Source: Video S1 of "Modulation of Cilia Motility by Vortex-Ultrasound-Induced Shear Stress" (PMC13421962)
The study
The authors build a 3.5 MHz vortex ultrasound (VUS) transducer, which makes a helical sound field intended to drive fluid streaming and shear stress, and test how primary cilia and calcium in cultured cells behave under it, compared with conventional focused ultrasound and no stimulation.

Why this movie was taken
It follows one primary cilium live through a single VUS exposure. The cell is a mouse kidney collecting duct cell (IMCD3) stably expressing SSTR3-GFP, a receptor that marks the cilium (green); cells were serum-starved to promote cilia. Single panel, fluorescence microscopy. The caption gives 5 s of baseline, then 30 s of VUS (500 kPa, 2000 cycles, 70 Hz pulse repetition). The printed clock runs from 0 to 60 s; whether its zero is the start of baseline is not stated. The scale bar length is not given.

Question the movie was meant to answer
What do the position and shape of the cilium do before, during and after one VUS exposure?

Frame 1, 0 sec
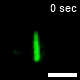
A single primary cilium stands on a kidney collecting duct cell as a straight rod with no visible bend. The cilium is a membrane-covered antenna built on a microtubule axoneme, which grows from a basal body (the mother centriole) docked at the cell surface. It lacks the motor machinery for beating, so bending is expected to come mainly from outside forces or movement at its anchorage. In other work, flow bends renal cilia elastically, with stiffness set by the axoneme and its basal attachment; whether bending itself opens calcium channels in the cilium is disputed.

SSTR3-GFP is a receptor in the ciliary membrane, concentrated there by selective trafficking and a diffusion barrier at the base. That explains why the cilium shines while the cell body is nearly dark. The marker reports the membrane's shape, not calcium or force. Since the whole shaft is seen in profile, the cilium probably lies largely along the focal plane. One end is narrower and dimmer, perhaps the distal tip or a part tilting out of focus; without a basal body marker, I cannot assign the base. A much fainter SSTR3-GFP spot lies beside the shaft. I cannot identify it, but it offers a local reference for any drift.

The vortex ultrasound will test whether streaming and shear deflect this rod, and whether it recovers. This frame is probably baseline, though the clock's zero is not defined.

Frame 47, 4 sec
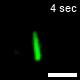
The cilium swings slowly as a stiff rod, turning by about 6 degrees over some 3 to 4 s while staying straight and almost the same length in projection. The tilt builds gradually from about 1 s, with no sudden jump. Little bending is visible, so the axoneme is probably pivoting rather than flexing.

The narrow end moves one way and the broad, bright end shifts slightly the other, by about 4% of the ciliary length. The faint spot beside the cilium shifts the same way as the broad end by most of that distance. Much of the broad end's movement is therefore probably shared, by drift of the field or movement of the whole cell, while the rotation belongs to the cilium itself and leaves the broad end as a possible base.

If the clock starts with baseline, this motion precedes the ultrasound, and later deflections must exceed it. In other kidney epithelial cells (MDCK), actomyosin activity in the cortex moves the basal body and contributes to random ciliary motion (PMC7105448); that, or residual medium flow, could explain the swing. If zero marks VUS onset, early streaming is equally possible.

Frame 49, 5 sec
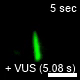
The ultrasound has just been switched on, and the cilium has not yet visibly responded. The "+ VUS (5.08 s)" label fits the 5 s baseline in the caption and so places clock zero at the start of baseline. The slow swing seen by 4 s therefore preceded the stimulus, and the earlier suggestion that it might be early streaming can be dropped. Cortical motion or residual medium flow remains possible.

The axoneme stays straight, with the same tilt and projected length within frame-to-frame variation, so the onset causes no resolvable jerk or bend. Each pulse lasts only about 0.6 ms, and motion at megahertz frequency would be far too fast for this camera to follow. What could show up is a sustained push from streaming. Bulk streaming takes time to build, and drag is weak close to the cell surface, so a delayed deflection is still plausible. SSTR3-GFP cannot tell us whether calcium signalling has begun.

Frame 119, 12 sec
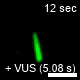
Seven seconds into the vortex ultrasound, the cilium is rocking slowly rather than leaning steadily to one side. Its narrow end swings one way until about 8 s, drifts back past its starting position by 11 to 12 s, then returns within about a second, so the tilt varies by about 5 degrees, much like the baseline swing. The axoneme stays nearly straight and its projected length hardly changes, which again suggests pivoting near the anchorage more than flexing.

The broad end swings less, creeping about 5% of the cilium's length sideways. The faint neighbouring spot creeps the same way by nearly as much, so this is mostly shared drift of the field or whole cell, with little movement of the base within its cortex. That makes the broad end the likelier base, with the narrow end as the free tip, though no basal body marker confirms this. The rod also slips briefly along its own length by about 5% and comes back, a movement the spot does not clearly share.

Steady streaming should hold a cilium to one side; these reversals instead fit cortical fluctuation or unsteady flow. A small push from the ultrasound could be hidden within them.

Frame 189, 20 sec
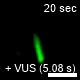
The cilium tilts further during the ultrasound and then partly eases back, still as a nearly straight rod. Its tilt grows by about 5 degrees between 12 and 18 s, to roughly 15 degrees, then relaxes by about 3 degrees within a second and holds until 20 s. The narrow end makes most of this excursion, swinging out until about 15 to 17 s and then coming back sideways. An exposure that simply pushed the cilium over would not be expected to let it return while the sound continues, so fluctuating cortical force or unsteady flow remains the better fit.

The broad end meanwhile creeps the opposite way throughout, by roughly 6% of the ciliary length. The faint neighbouring spot moves the same way by about half as far. Part of the creep is therefore shared drift of the field or whole cell, and the rest may be the basal anchorage shifting in the cortex, though the spot is too dim to separate these firmly.

The narrow end also fades as projected length stays nearly constant, and the spot dims over the same seconds. A change of focus across the field would explain both, although bleaching could contribute; axonemal shortening is not evident.

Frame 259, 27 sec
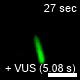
Over 22 s into the exposure, the cilium is mainly being carried as an intact rod, with no growing lean or bend. The broad end keeps creeping in the same direction as before, by about 3% of the ciliary length, and the whole rod also slides along its axis toward that end. The tilt stays near 12 to 13 degrees until about 24 s, builds to 15 degrees by 26 s, and finishes only 1 to 2 degrees beyond its angle at 20 s.

Drag from steady streaming should tilt or curve a hinged cilium rather than carry both ends together. The faint neighbouring spot moves in the same directions, by about two thirds or more of the distance, so most of this carriage is probably the field or whole cell drifting. It says little about the cortex around the basal body. Ultrasound could be displacing the cell or dish, but similar drift was already present before the sound.

The narrow end brightens a little around 21 to 23 s before fading, and the spot shows a slight rise at about the same time. Bleaching cannot explain that recovery, so small movements in and out of focus are likelier, and the slight loss of visible length at 27 s need not mean shortening.

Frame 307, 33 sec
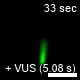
The cilium now makes its largest swing so far, turning by roughly 19 degrees about its broad end while the ultrasound is still on. It changes little until 29 s, moves abruptly by 30 s, then keeps turning through upright at about 32 s to lean the other way by 33 s. The narrow end travels about 30% of the ciliary length while the broad end stays nearly still, so the broad end is again the likelier base, and the whole-rod carriage seen earlier does not explain this movement.

The shaft stays nearly straight, as expected if the basal attachment yields more readily than the axoneme. The free end also dims, broadens and looks about 15 to 20% shorter, so the cilium is probably tilting out of focus too. The faint neighbouring spot disappears over the same seconds, so a change of focus across the whole field may add to this.

The swing exceeds baseline drift, making ultrasound-driven flow a stronger candidate. However, steady streaming should have acted sooner than 24 s after onset; unsteady flow, or an active cortical pull on the basal body, remains possible.

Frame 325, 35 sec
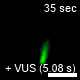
The cilium keeps leaning in the direction it took by 33 s, turning about another 7 to 8 degrees in some 2 s as the exposure nears its expected end at about 35.1 s. The rotation shows no large jump or lasting reversal: the narrow end travels roughly 12% of the ciliary length while the broad end barely moves, again favouring that end as the base. The shaft remains nearly straight, so most of the motion is probably pivoting at the basal body, with little axonemal bending.

Since 29 s the lean has changed by roughly 26 degrees, and its persistence sets it apart from the earlier rocking. At this size viscosity dominates, so an elastically anchored cilium under constant drag should settle quickly; slow turning instead suggests a gradually changing flow, creep of the basal attachment in a viscoelastic cortex, or an active cortical pull. Visible length hardly changes. If the ultrasound is holding this lean, it should begin to relax once the sound stops, although a creeping anchorage might recover slowly or only partly.

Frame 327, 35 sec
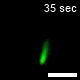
The vortex ultrasound has just been switched off, judging by the loss of the VUS label and the 30 s exposure in the caption, and the cilium has not visibly recoiled. Over about 0.2 s, the shaft stays nearly straight and keeps the same lean, with differences no larger than frame-to-frame variation.

This rules out a large, immediate snap back, but does not yet show whether the ultrasound was holding the lean. Streaming can outlast the sound briefly as the fluid's momentum dissipates, and a cilium anchored in a viscoelastic cortex may return over seconds or longer. If cortical pulling or creep set the lean instead, it could persist.

The broad end now shows slightly more of its extent, but the label had overlapped it, so this is not growth.

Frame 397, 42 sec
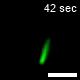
Seven seconds after the ultrasound stopped, the cilium still holds its new lean and has not recovered toward its earlier orientation. It first tilts about 8 degrees further the same way by 37 to 38 s, swings back to roughly its switch-off angle by 41 s, then leans slightly further again. The broad end shifts by only about 3% of the ciliary length, so the shaft is still pivoting there, nearly straight.

The cilium has negligible inertia, so it cannot coast; the extra lean needs residual flow or continued movement of its anchorage. Persistence alone does not rule out an earlier push by the ultrasound: in other work on cilia after flow, reported relaxation times range from about 5 s to about 2 min (PMC8632022), and some cilia settle in a different configuration (PMC3555858). But a cilium that was only relaxing should not first lean further. Reorientation of the basal body in the cortex, by creep or cortical pulling, fits better, with the familiar slow rocking superimposed. Whether ultrasound triggered it remains unresolved.

The free end looks sharper and brighter at 42 s, probably because it has returned toward focus, which supports the earlier view that its dimming was not shortening.

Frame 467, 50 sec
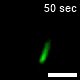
With the ultrasound off, the cilium makes a large, reversible swing about its broad end. It turns back some 12 to 13 degrees between 42 and 46 s, nearly reaching upright, then returns over the next 4 s to end about 3 degrees beyond its 42 s lean.

Elastic recovery or relaxing creep could explain the first half, but not the renewed lean, which needs fresh force. Active cortical actomyosin turning the basal body is a good candidate, though unsteady residual or convective flow remains possible. The 42 s idea of a lastingly reoriented base is therefore weakened. So is the case for ultrasound driving the swing after 29 s: motion of comparable size occurs without sound, and 5 s of baseline was too short to sample it.

The shaft stays nearly straight. Its free end is clearest near upright, where visible length comes back to within about 15% of its starting value. It then dims, with 12 to 16% less visible length by 50 s than at upright, so the swing probably carries it out of the focal plane rather than shortening it.

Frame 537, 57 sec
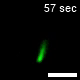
About 22 s after the ultrasound stopped, the cilium is still swinging, and its base is moving too. The shaft leans another 9 degrees, unevenly, until about 55 s, the furthest lean of the recording so far, then turns back by roughly 12 degrees in a little over 2 s, ending a few degrees more upright than at 50 s. From 50 s the broad end creeps sideways, opposite to the lean, by about 8% of the ciliary length until 57 s, and also shifts by a similar amount along the shaft.

Drag on the shaft alone would not readily carry a firmly anchored base, so the cortex holding the basal body, or the whole cell, is probably moving. The faint neighbouring spot reappears very dimly around 54 s, sideways close to where it faded at about 30 s, whereas the broad end has by now moved back by more than a tenth of the ciliary length. If it is the same spot, the base has moved sideways relative to its surroundings, which field drift cannot explain, although the shift along the shaft does appear shared. Residual streaming seems unlikely this late, although convection remains possible. The continued motion strengthens the case for sound-independent rocking, without excluding an earlier ultrasound contribution.

Visible length falls as the lean grows and partly recovers on return, which fits out-of-plane tilt rather than axonemal shortening.

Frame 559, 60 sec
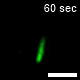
The cilium is still rocking as the recording ends, about 25 s after the ultrasound stopped, and has not settled into a resting position. The shaft turns back toward upright by about 8 degrees, mostly between 58 and 59 s, then leans out again by 2 to 3 degrees by 60 s, while the base creeps only about 3% of the ciliary length. The nearly straight shaft again suggests pivoting at the basal anchorage. This renewed reversal fits fluctuating cortical forces or unsteady convection better than simple elastic recovery.

The free end sharpens and visible length rises by roughly 15 to 20%, so the shaft is probably returning to focus. It still ends about a fifth to a quarter shorter in view than at the start. Remaining tilt, defocus and bleaching can account for that, but one projected image cannot exclude a small real shortening.

The cilium stays intact and ends leaning opposite to its baseline side. Its largest swing began during the ultrasound, but the late onset and continued motion afterward leave causation open; matched unstimulated cilia are needed to separate a response from spontaneous rocking.

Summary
The cilium is a membrane-covered microtubule antenna, anchored by a basal body in the cell cortex and outlined here by SSTR3-GFP. It does not beat, so its motion should come from fluid drag or from movement of its anchorage. It was already swinging by about 6 degrees during baseline (0 to 5 s). After the vortex ultrasound came on at 5.08 s, it kept rocking slowly, at about the baseline pace, while its probable base, the broad end, crept sideways. From about 29 s it turned by roughly 26 degrees, passing through upright to lean the other way by 35 s. It did not snap back when the sound stopped at about 35 s, but leaned about 8 degrees further by 38 s. It then swung back 12 to 13 degrees and out again (42 to 50 s), reached its furthest lean near 55 s, and was still rocking at 60 s. The shaft stayed nearly straight throughout, so it mainly pivoted at a compliant base, with basal translation added. Cortical forces and unsteady flow could both produce this motion.

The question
The movie answers the descriptive question partly. Before the exposure (0 to 5 s), the cilium is nearly upright with a slight swing. During it, the cilium first leans up to about 15 degrees one way (17 to 18 s), then crosses upright (32 s) and leans about 13 degrees the other way by 35 s. Afterward it keeps that side of lean, fluctuating between about 3 and 29 degrees (46 and 55 s), and does not regain its baseline orientation. Its shape changes little: I saw no clear sustained bend, and visible length falls as the later lean grows. The movie does not show that ultrasound caused the swing, because it came 24 s after onset, baseline was short, and turning was on average faster after the sound than during it. The paper's repeated-stimulation movie does not settle this: its cilium also makes large swings at varied delays during exposures, returns within about 5 s of the first one ending, and yet stays strongly tilted for tens of seconds after the third. No unstimulated control movie was available.

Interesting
First, the probable base creeps one way until about 27 s, then reverses from about 29 s and has mostly returned by 60 s. A faint neighbouring spot shares about two thirds of the outward creep, so much of that is drift of the field or whole cell. It does not appear to share the sideways return, so the basal body may then be moving with the cortex. Confidence is low to moderate, since the spot is unidentified and vanishes between about 32 and 53 s; label the basal body and use fixed fiducials, with and without actomyosin inhibition.

Second, the shaft pivots almost rigidly, which suggests the basal attachment yields more readily than the axoneme. Rigid rotation is one of several deflection modes seen in other work under flow, beside smooth and hinged bending (PMC3555858). Confidence is moderate, because bending out of plane would be missed. Fast volumetric imaging under calibrated flow could measure both stiffnesses.

Third, visible length ends roughly 20 to 25% below its starting value, although it comes back to within about 15% when the cilium stands near upright at 46 s. Tilt or defocus is likeliest, with bleaching contributing. Loss of tip membrane is a weaker possibility: cilia can release receptors in vesicles, especially in cells lacking the BBSome (PMC11724091), though I saw no shedding. Confidence is low; three-dimensional length with an axonemal marker, in stimulated and unstimulated cells, would distinguish these.

